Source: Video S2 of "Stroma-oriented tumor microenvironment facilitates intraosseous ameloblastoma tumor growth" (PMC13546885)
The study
The authors collect the secretome (concentrated conditioned medium, enriched in extracellular vesicles) of mesenchymal stromal cells from human ameloblastoma, a jaw tumour (AMMSCs), and test what it does to ameloblastoma epithelial cells in culture and in mice.

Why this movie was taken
It is a live wound healing (scratch) assay. AM-1 cells, a human ameloblastoma epithelial line, were grown on a glass-bottom dish, put in growth factor-free medium, scratched with a 10-µL pipette tip and treated with PKH-labelled secretome (20 µg/mL) from AMMSCs of donor CONV01. Imaging is low-coherence holotomography (grey, label-free); red is most likely the PKH dye, though no label confirms this. One field is shown in the two frames available, with no untreated control beside it. The methods give one image every 20 min for 48 h; the first frame is labelled 1/73, 00:00:00, so the file may cover a shorter period (unsure). A scale bar is printed, but its value is hard to read.

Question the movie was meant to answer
How do AM-1 cells at the edges of a scratch behave over time in the presence of AMMSC secretome?

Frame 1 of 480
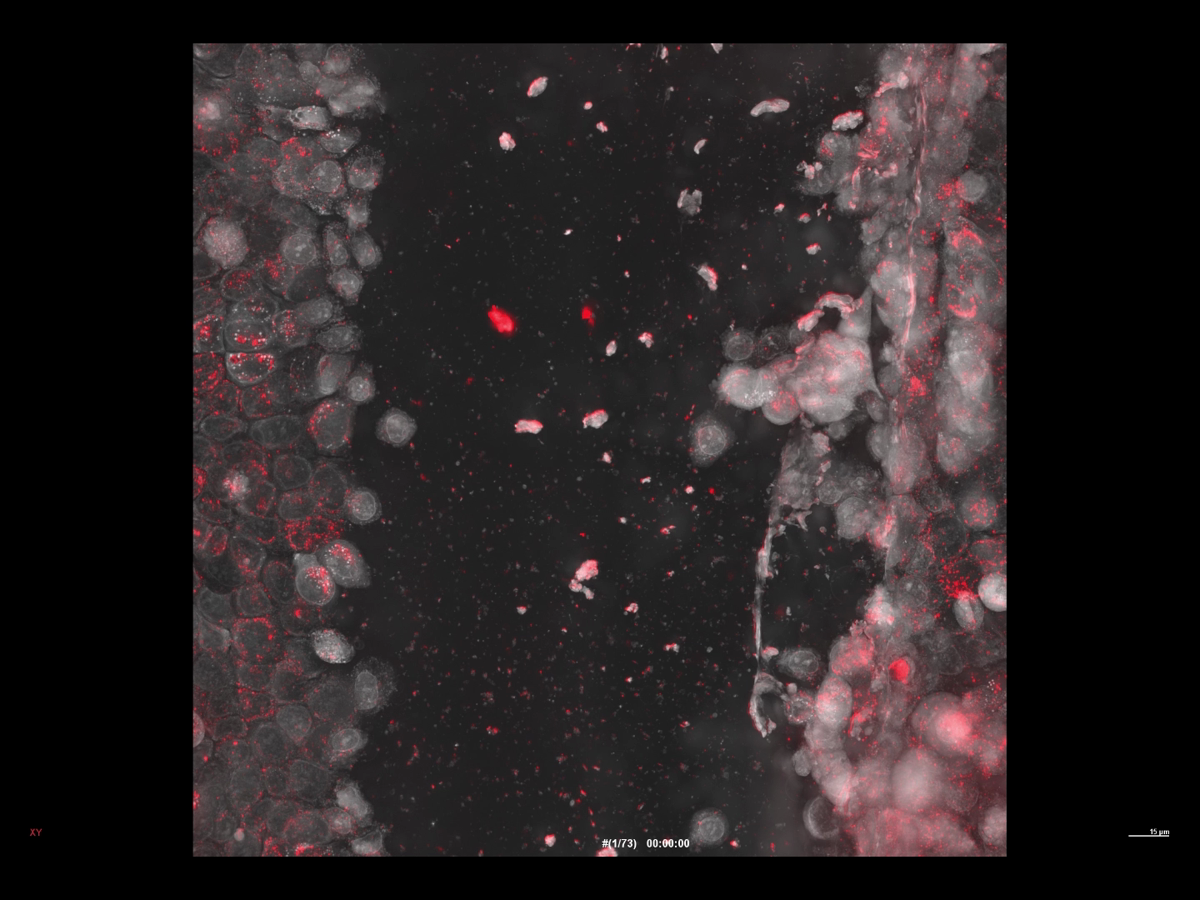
AM-1 cells are tumour epithelial cells that grow as a cohesive sheet. In other epithelia, wounding frees the edge cells from their neighbours, and released ATP, calcium and ERK signalling lead them to spread Rac-driven lamellipodia and pull followers along through cell-cell junctions. Growth factor-free medium limits other stimulation while stromal secretome is supplied, but without an untreated control, closure here could not be credited to the secretome alone.

At time zero the wound is open and the cells have not visibly begun to migrate. Along the cleaner margin the sheet keeps its cobblestone packing, while its edge cells are rounded, with no clear lamellipodia, as expected of cells that have lost neighbours and adhesion. The opposite margin is more damaged: cells are heaped into thick clumps, and a strand, probably torn membrane or matrix, hangs into the gap. That side may have to re-adhere and flatten before advancing.

Presumed PKH signal already lies as puncta over many cells, so vesicles have probably bound or begun to be internalised; this projected-looking view cannot separate the two. Fragments in the gap carry it too. PKH inserts into any lipid membrane and can aggregate, so signal alone does not prove vesicle delivery.

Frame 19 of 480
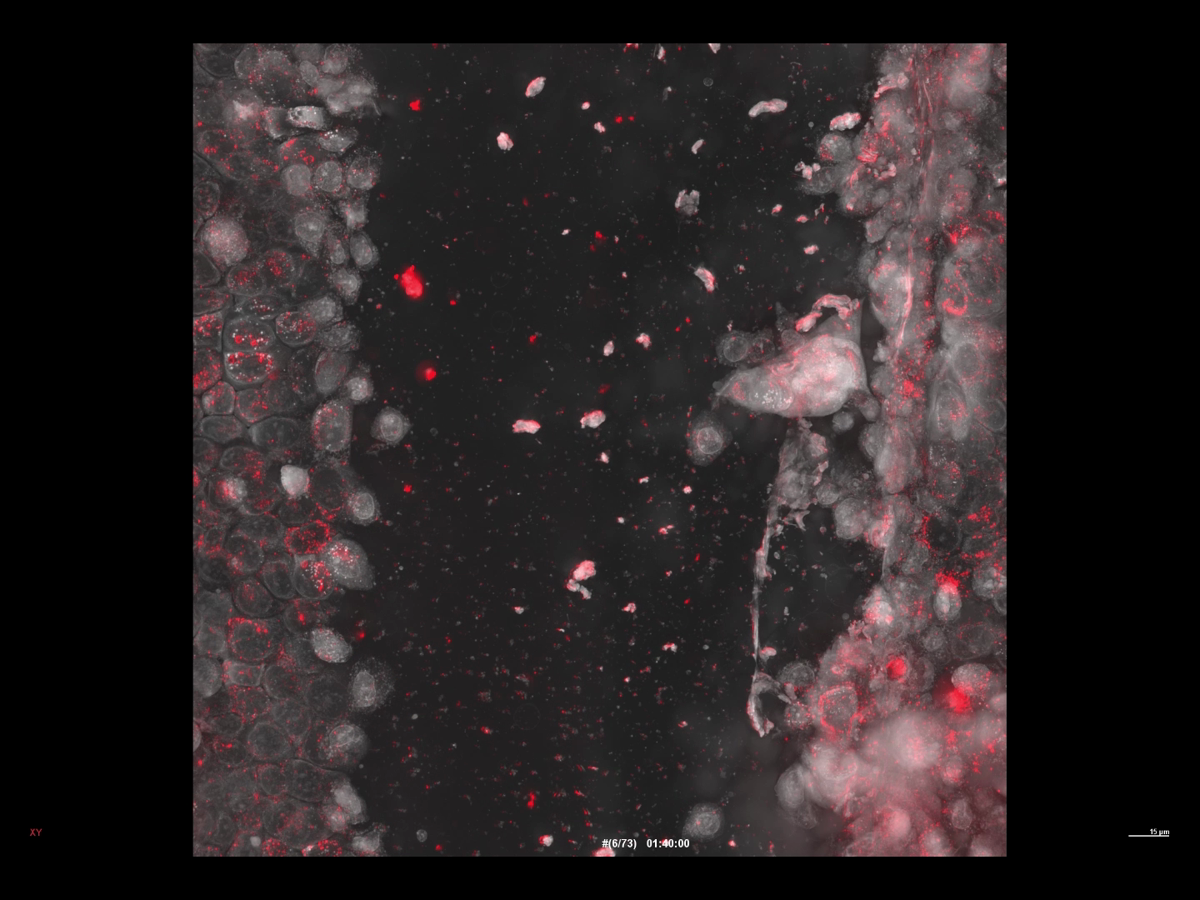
In the first 100 minutes the AM-1 cells mainly repair their contacts with one another, and migration has hardly begun. The lobed clump hanging off the damaged margin becomes a smooth, tapered mass, mostly within 40 minutes, and its cell outlines blur. Known compaction of epithelial aggregates suggests that cadherin contacts are re-forming while cortical actomyosin pulls the surface taut. Further along that margin, the heaped cells slump and rearrange, perhaps by settling and re-adhering.

Along the cleaner margin, a few edge cells look slightly broader, but most stay rounded and the gap has not narrowed. They probably still need to build adhesions and polarise before they can advance. Behind them, one flat sheet cell ruffles at about 0:40, rounds up among small blebs by 1:00, and condenses to a bright body about 10 µm across. Shrinkage with blebbing favours death over mitosis, but the outcome is not yet visible.

The largest PKH-positive bodies in the gap shift between time points while the fragments stay put, so they are probably floating dye or vesicle aggregates. Cell-associated puncta persist, but uptake remains unproven.

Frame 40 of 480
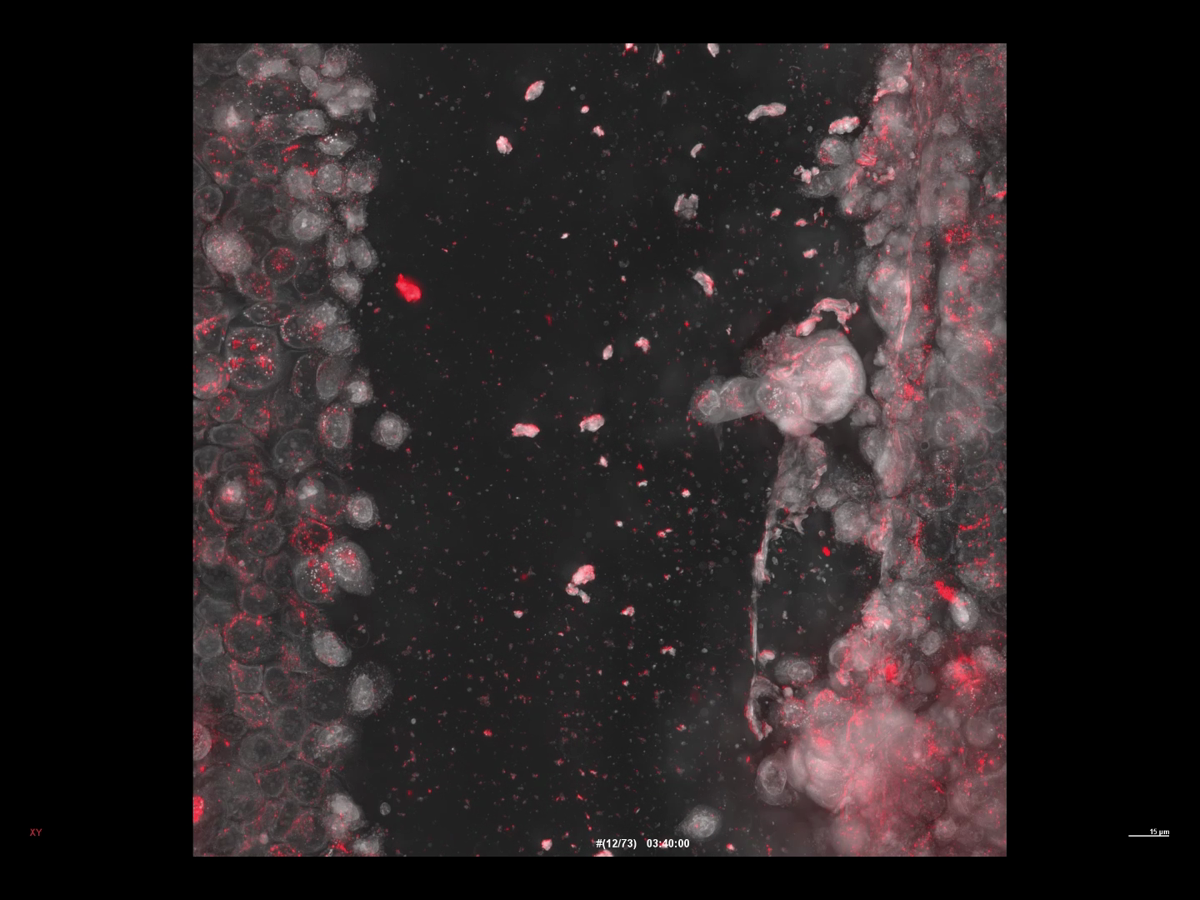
The detached AM-1 cells regroup over these two hours while the wound stays about as wide as before. The tapered clump at the damaged margin holds its shape at first, then rounds into a ball and, between about 3:00 and 3:40, sends a short finger of cells into the gap. The finger reaches the lone neighbouring cell, which is then no longer separate and has probably joined it. Cadherin contacts and cortical tension could drive this, though passive contact is possible. Distinct cells and lobes reappear, so the earlier smoothing was not stable compaction.

The cleaner margin hardly advances; its edge cells remain mostly rounded, without clear lamellipodia, so adhesion or polarity probably still limits them. The bright rounded cell behind it collapses between 2:00 and 2:20 into a small dense bar inside a pale disc, lying against a neighbour's nucleus, and stays that way. A condensed corpse, perhaps taken in by the neighbour as epithelial cells can do, fits better than respreading or division; no daughter pair appears.

Fewer loose PKH-positive bodies remain in the gap, probably through drift or settling; this does not show uptake.

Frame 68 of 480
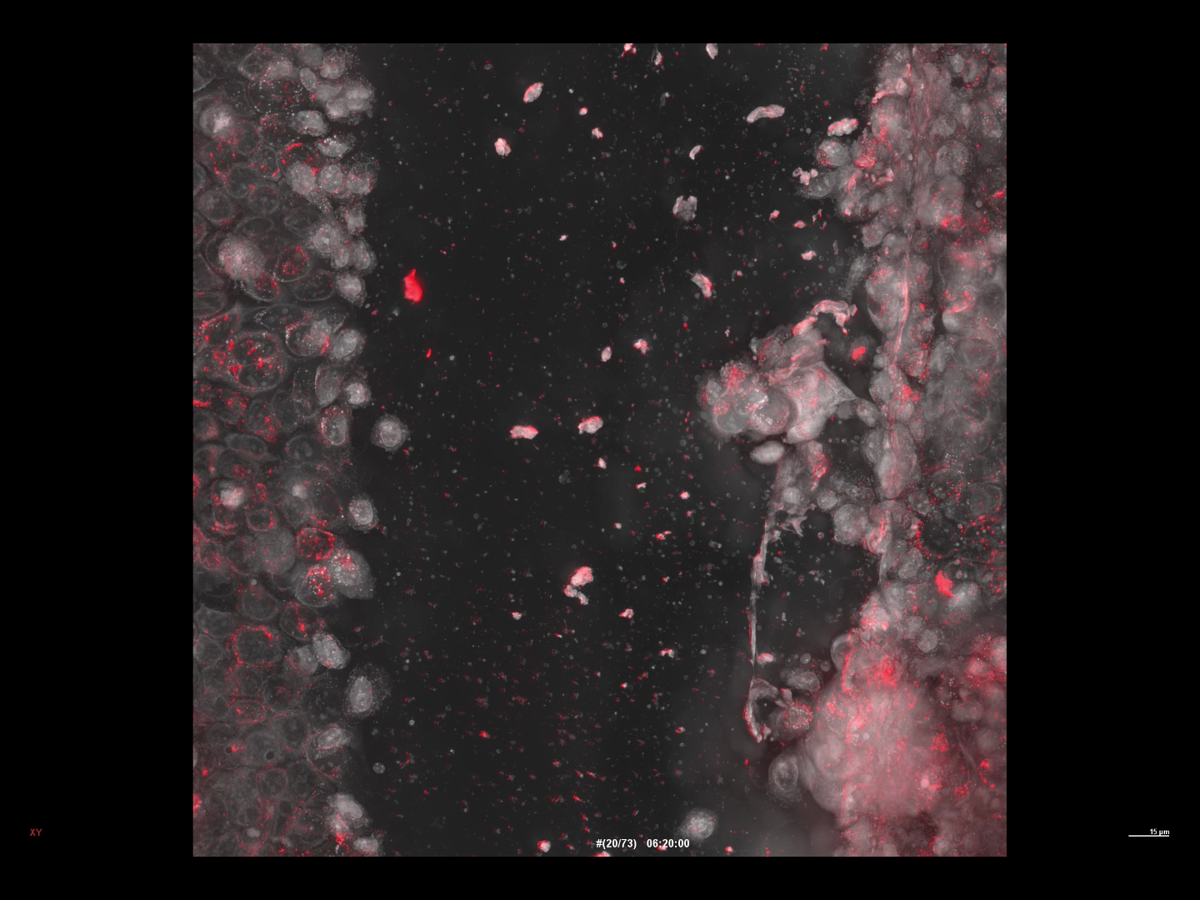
The AM-1 cells of the hanging clump still reorganise without closing the wound. From about 4:00 to 5:00 the finger shortens and thickens into a broad lobed cluster, so it was not the start of sustained advance. The ball it came from becomes angular, with a pointed corner drawn toward the damaged margin. It has probably gained adhesions there, and actomyosin tension between these anchors could deform it, although cell rearrangement inside the clump could contribute. One rounded cell bulges from its underside and then appears as a distinct oval body, perhaps squeezed out or poorly attached. The large heap farther along that margin becomes a smoother dome, suggesting tighter cohesion.

At the cleaner margin, cells remain rounded and almost stationary after more than six hours, so weak adhesion or polarity probably still limits them. PKH-positive puncta become more conspicuous on the former finger cells, through uptake, surface capture or reorientation of labelled cells.

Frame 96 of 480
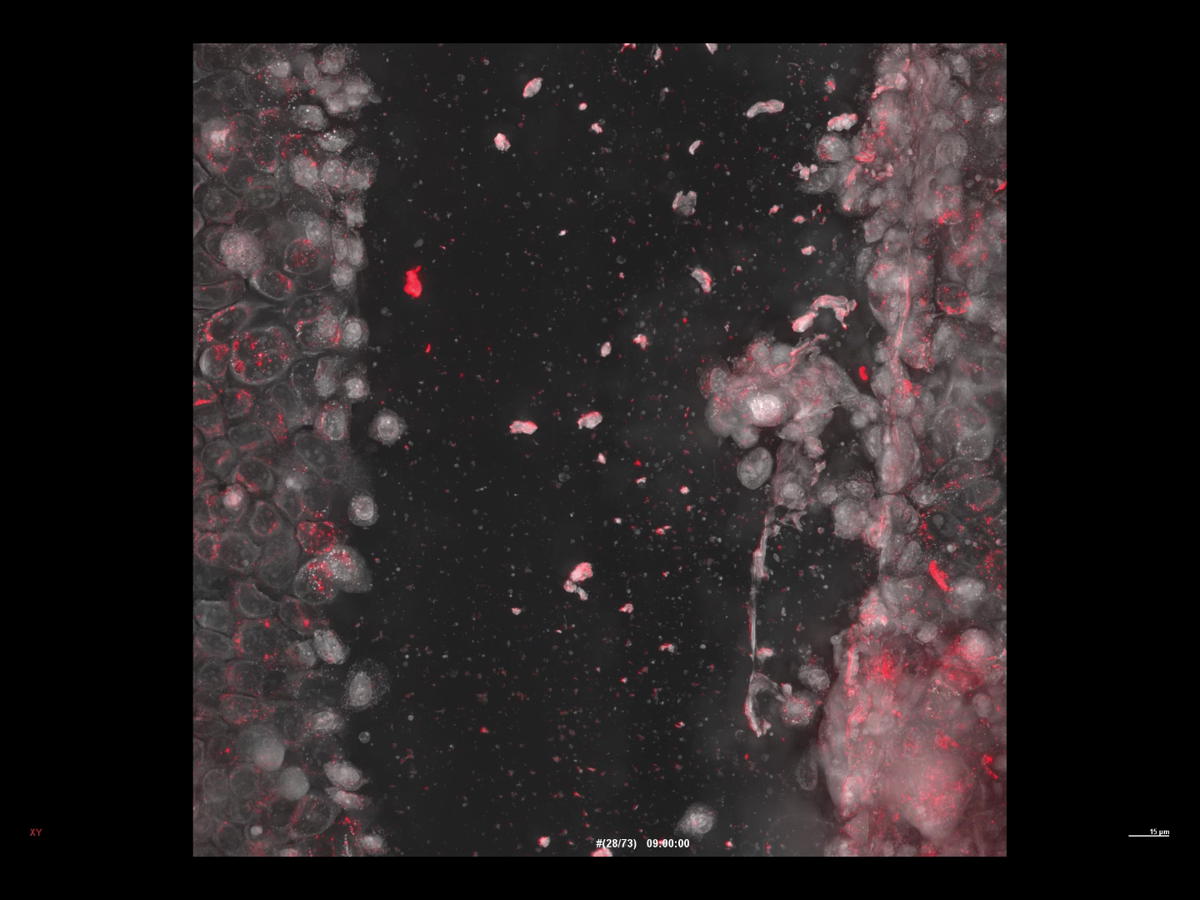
After nine hours the AM-1 cells are still rearranging locally, and neither margin shows sustained advance. The oval cell beneath the hanging clump enlarges, mainly between about 7:00 and 8:00, then becomes paler with visible internal structure. Lower dry-mass density from swelling would fit, as would a flattened cell turning face-on. It stays rounded, so it is not clearly respreading. The clump loses its smooth, angular outline and its cells bulge separately, so the earlier tension or cohesion was probably not maintained. One cell within it becomes compact and bright by 9:00, through mitotic rounding, death or overlap.

The large heap draws back slightly from the gap, mostly late in the interval, consistent with cohesive contraction or weak substrate anchorage.

At the cleaner margin, the edge cells stay rounded, but by about 8:00 a very faint granular layer shows between two of them, perhaps a flat cell from behind starting to slide out. Behind this edge the sheet divides: one cell rounds from 7:40, elongates at 8:40 and is two rounded daughters by 9:00. So the cell cycle proceeds before the margin can advance. PKH puncta persist on sheet cells, but with closure stalled, uptake cannot be linked to migration.

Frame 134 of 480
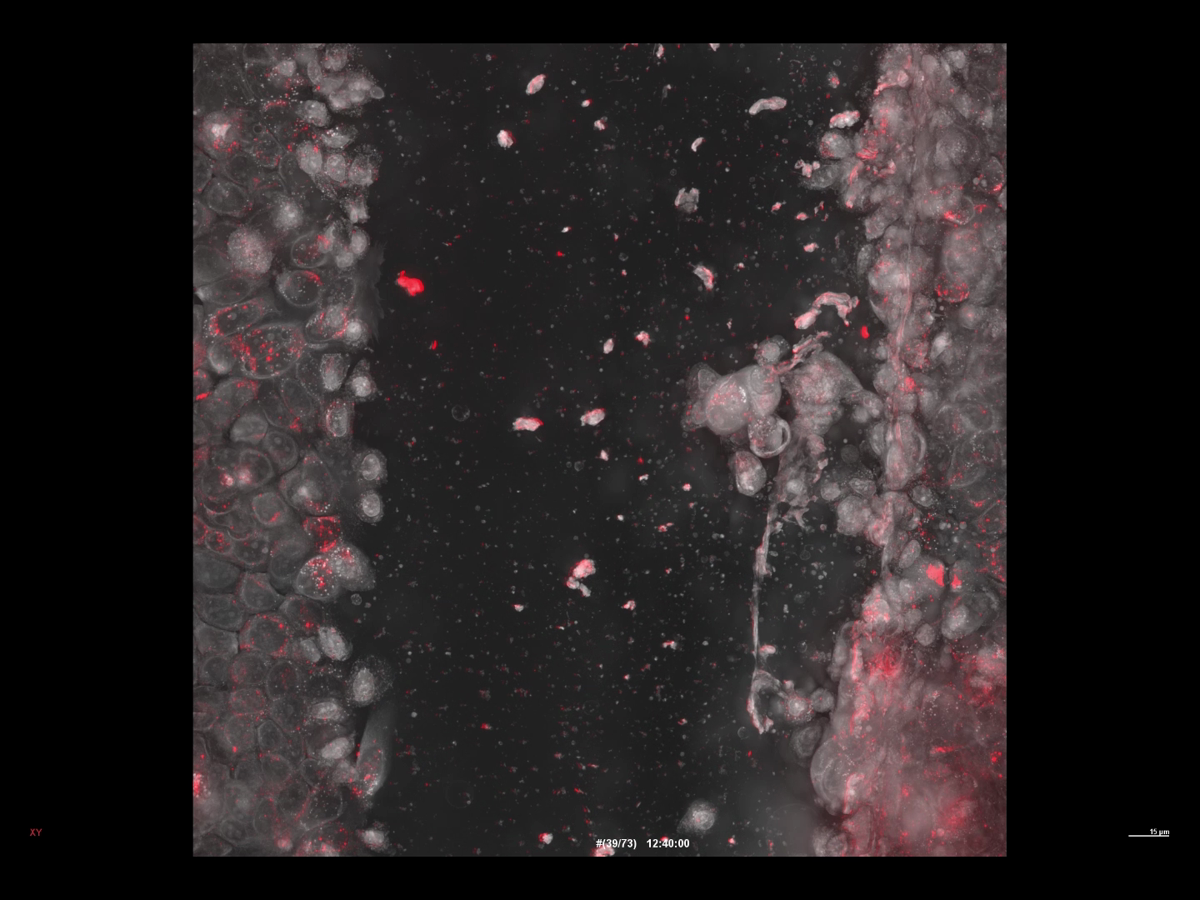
After nearly 13 hours, a few AM-1 cells at the cleaner margin begin to spread, though the wound stays open. From about 9:40 a thin fringe with fine pointed tips appears along the upper stretch, and by 11:20 it is a spiky veil lying outside cells that are still rounded. It therefore probably comes from flatter cells behind or beneath them. From about 11:00 a cell low on that margin emerges and lengthens along the wound edge. These could be the first lamellipodia, suggesting that adhesion and Rac-driven actin assembly are starting to work locally. One cell standing off the margin moves back beside another edge cell after 12:00, so contact with neighbours may still outweigh outward movement. The two daughters behind the edge flatten back into the sheet by about 10:00.

In the hanging clump, the bright cell seems to give way to two unequal rounded cells by about 10:40. Division is possible, but so is cell sorting. The brighter one then becomes a pale-centred ring with a crescent rim, probably a vacuolated, dying or engulfing cell. A ruffled edge nearby points to active protrusion or blebbing. The spreading low cell carries PKH puncta, but so do stationary cells.

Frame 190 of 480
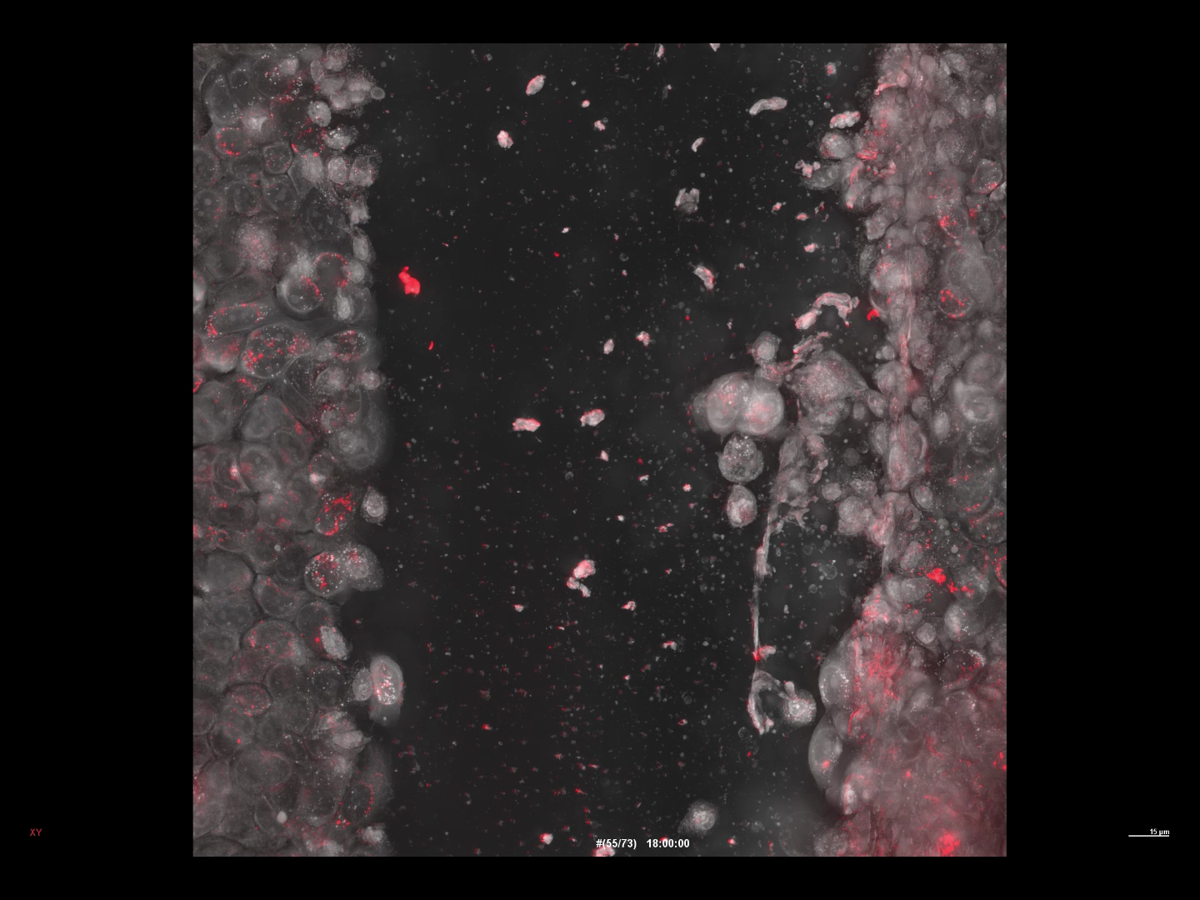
One AM-1 cell now crawls along the cleaner margin rather than into the wound. The elongated cell low on that edge moves about 45 µm along it between 12:40 and 18:00, some 8 µm per hour, and passes a rounded neighbour that never moves. From 16:40 to 17:40 it drags a thin straight trailing fibre, as a polarised cell does when its rear adhesions release slowly. It shortens into an oval at 18:00, so the run then pauses. Migration machinery thus works here, but it is not yet directed across the gap. A flat cell spreads into the place it left.

Farther up, rounded edge cells merge into a broader outline with a faint fringe, and one formerly separate cell is no longer distinct by 18:00. Re-formed junctions and modest lamellipodial spreading would explain this slight advance.

In the hanging clump, the crescent-rimmed ring becomes a granular sphere by about 17:00, while the large pair becomes smoother. The big heap pulls clear of the strand-end cell, and from about 13:00 smooth lobes bulge from its gap side and lengthen along it, perhaps spreading cells. Behind that margin one cell rounds and gives way to a pair at about 15:00, probably dividing.

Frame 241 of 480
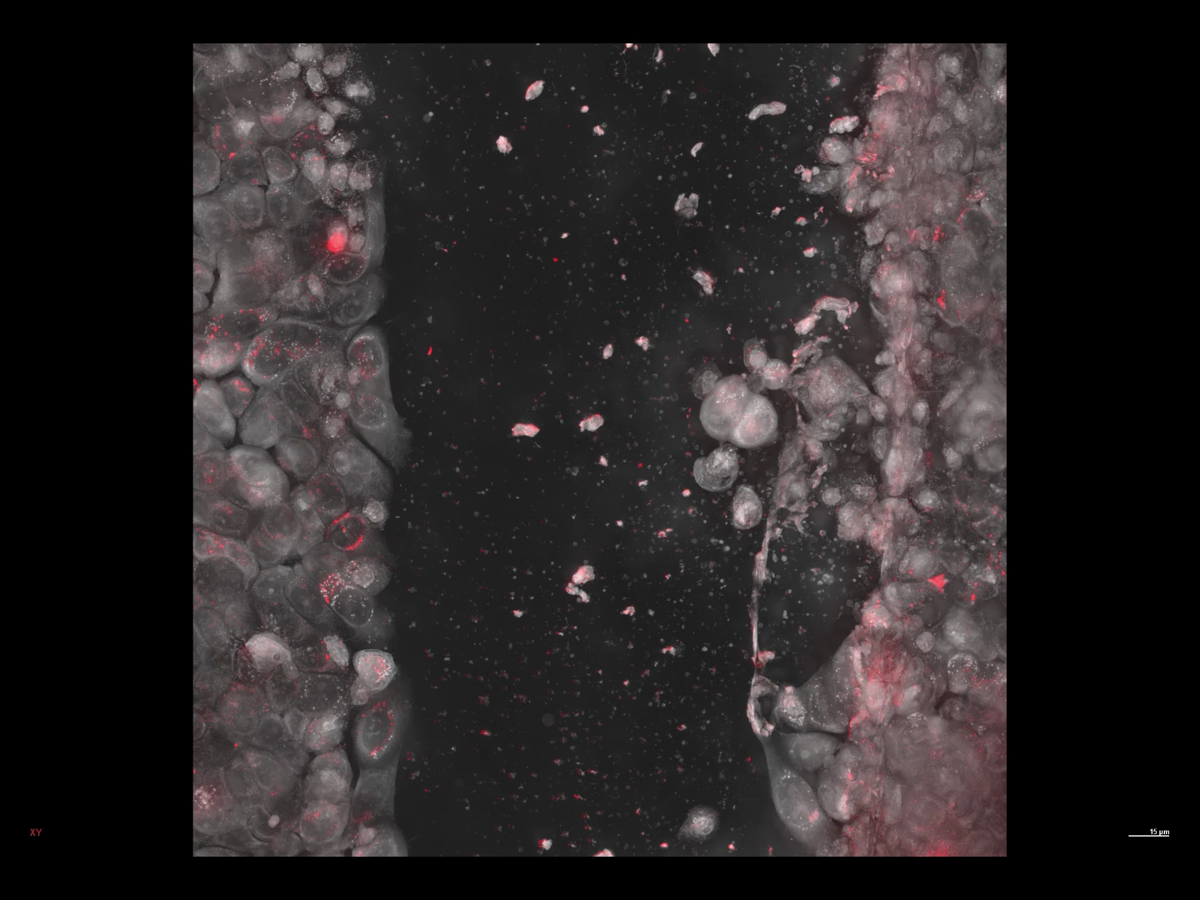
From 18:00, AM-1 cells on both margins shift from rounding to spreading, and the first persistent, though small, advance appears. The recording clock stops at 22:40, and the last scene differs by roughly two hours of ordinary change, so some time is probably missing. At the cleaner margin, flat cells with smooth borders and thin outer fringes now lie along the wound, several of them outside small bodies that are still rounded. Flat cells emerging from behind, as well as respreading, probably build this border, with junctions and Rac-driven lamellipodia supported by firmer adhesion. It gains at most about 8 µm. The crawling cell has stopped and stays oval, still trailing a fibre. Behind the edge, a cell rounds at about 19:40 and two flatter cells lie there by 21:20, so it probably divided.

The heap's smooth lobes turn out to be early protrusions. Cells reach the strand-end cell by 18:40, form a broad bridge by about 19:20, partly withdraw near 21:00, then extend again. The final concave edges suggest actomyosin tension between anchors. The strand may act as a foothold, while the hanging clump remains rounded.

Around 20:00 a large PKH-positive aggregate leaves the gap and stays with edge cells. Surface capture, drift or engulfment could explain this.

